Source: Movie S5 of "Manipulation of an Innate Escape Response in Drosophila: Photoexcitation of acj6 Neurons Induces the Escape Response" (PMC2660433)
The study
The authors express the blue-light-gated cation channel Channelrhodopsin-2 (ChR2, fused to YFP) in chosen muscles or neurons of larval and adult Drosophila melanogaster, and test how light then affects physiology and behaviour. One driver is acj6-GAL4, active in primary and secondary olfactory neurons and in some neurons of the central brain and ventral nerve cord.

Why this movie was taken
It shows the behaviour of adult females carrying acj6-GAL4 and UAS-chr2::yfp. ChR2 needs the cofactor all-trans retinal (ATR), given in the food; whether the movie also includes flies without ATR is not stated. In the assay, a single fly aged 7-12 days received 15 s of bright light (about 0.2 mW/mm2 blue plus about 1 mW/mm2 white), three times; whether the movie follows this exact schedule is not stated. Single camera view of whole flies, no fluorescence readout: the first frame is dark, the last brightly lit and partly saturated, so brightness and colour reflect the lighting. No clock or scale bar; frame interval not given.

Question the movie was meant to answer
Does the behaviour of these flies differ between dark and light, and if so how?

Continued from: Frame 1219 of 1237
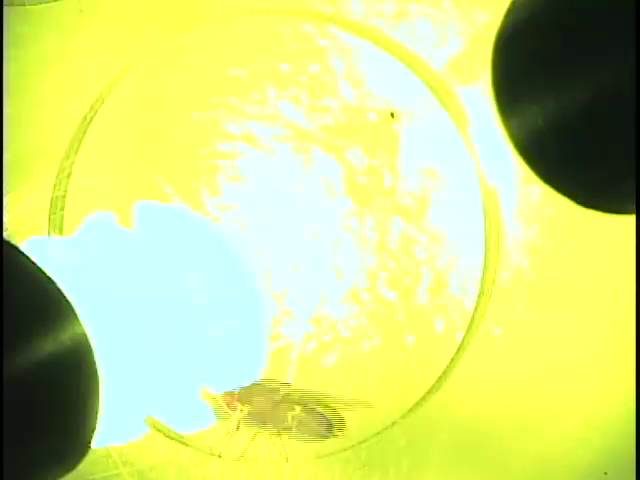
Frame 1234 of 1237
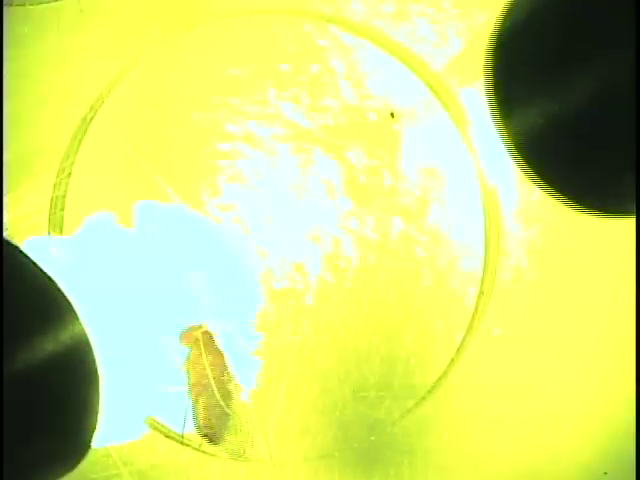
The retinal-fed fly is active again in the light, but stays near the lamp and turns in place rather than leaping or crossing the chamber. It first advances about a body length along the wall. Its head then swings inward by roughly 60 degrees while its abdomen settles at the wall, and afterwards it only sways slightly, with a leg still reaching the wall and the wings trailing. Lower leg-stepping drive, or repeated sensory steering at the wall, could produce this.

A soft dark patch beside the fly is its own shadow, which appears whenever it nears this lamp, so it is no sign of a new visual stimulus. The other lamp does shift at the end, so the light is no longer perfectly steady.

With three frames left, no lights-off period has been shown. This fly groomed in place in the dark; in the light it alternated walking, stops and jump-like displacements that the control never made. That fits ChR2 in acj6 neurons intermittently triggering escape, but one fly per condition cannot exclude vision or individual difference.

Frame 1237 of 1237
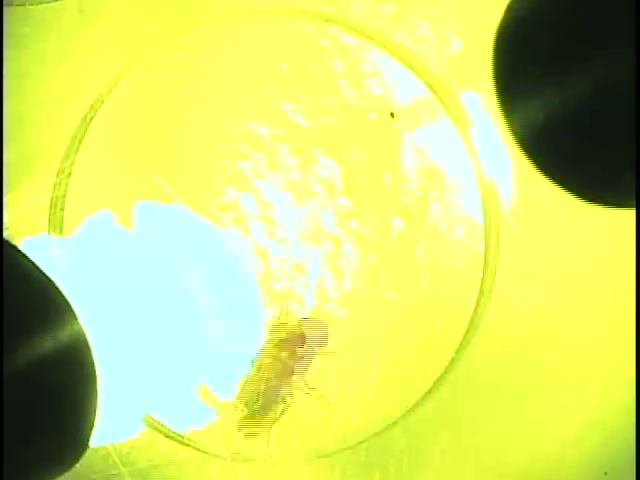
The retinal-fed fly breaks out of its turning in place and moves off the wall into the open chamber, so its drive to move had not run down when the movie ends. Its head swings away from the near lamp by roughly 40 degrees and travels almost a body length, while the abdomen moves much less, as in a pivoting step-off. The body is strongly split between video fields, so it is still moving fast; legs extend on one flank, and no take-off can be confirmed.

Its shadow sweeps away with it. The other lamp is still shifting, and could have contributed to this restart.

The light is on to the end. Renewed movement fits continuing ChR2 depolarization of acj6 neurons raising descending leg commands, but without lights-off recovery, vision and individual difference remain unexcluded.

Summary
Retinal-bound ChR2 opens in blue light and should depolarize acj6-expressing olfactory, central brain and nerve cord neurons; descending pathways could then alter leg motor programmes. No clock is given, so times are frame numbers.

The first fly is the control: its title card (1-130) says acj6-GAL4, two UAS-ChR2 copies, without supplementary retinal. It walked and paused in the dark (133-244). In light (247-565) it shifted its legs, stood at and followed the wall, crossed once, paused and restarted, never covering more than about half a body length in three frames. A second card (574-691) introduced the retinal-fed fly. That fly stayed in place in the dark, probably grooming (700-802). In light (from 805) it walked in loops, then made repeated sudden displacements of about one to two and a half body lengths in three frames (862, 910-913, 1009, 1051, 1084, 1111, 1165-1168), several of them starting or ending almost at rest. Between them it walked, followed walls and stopped, including a long bout belly toward the camera (1177-1213). It was stepping off as the movie ended (1237).

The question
Yes, for the retinal-fed fly. In the dark it stood and probably groomed; in light it walked, paused and repeatedly made jump-like displacements, travelling roughly three times farther per frame than the control did in light. The control walked and stopped in both dark and light, and none of its movements in light matched the other fly's leaps. Because both had the same genotype, the contrast fits retinal-dependent ChR2 activation of acj6 neurons triggering an escape-like jump programme. The movie does not prove it: it shows one fly per condition, take-offs and wingbeats fall between samples or are blurred, the position changes at light onset (244-247, 802-805) are probably edits that hide response latency, and no lights-off recovery appears. Individual difference, or retinal enhancing a visual escape, remains possible.

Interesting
1. Leaps were intermittent under steady light, separated by walking and near-complete stops (934-952, 1018-1024, 1177-1213). Sustained acj6 depolarization may build toward threshold in an escape pathway that then resets. In other work one giant fibre spike suffices to drive jump and flight muscles (PMC6469880). Confidence is moderate for the pattern, low for the pathway. Test: high-speed video with giant fibre or jump-muscle recording during steady light, and giant fibre silencing.

2. Which acj6 neurons matter is open. Odours can evoke a jump reflex (PMC2409174), so olfactory input is plausible, but central brain or nerve cord cells in the driver could trigger jumping directly. Confidence is low. Test: Orco-GAL4 drivers, antenna removal, and GAL80 restricting ChR2 to chosen acj6 cells; include blind flies.

3. After the largest late displacement the fly lay or clung belly toward the camera for about forty frames, moving its legs, before rolling to profile (1165-1219). This could be a bad landing and slow righting, or a lull from ChR2 sag or circuit fatigue. Confidence is low. Test: record acj6 neurons in long and pulsed light, and film from two sides in a larger arena.

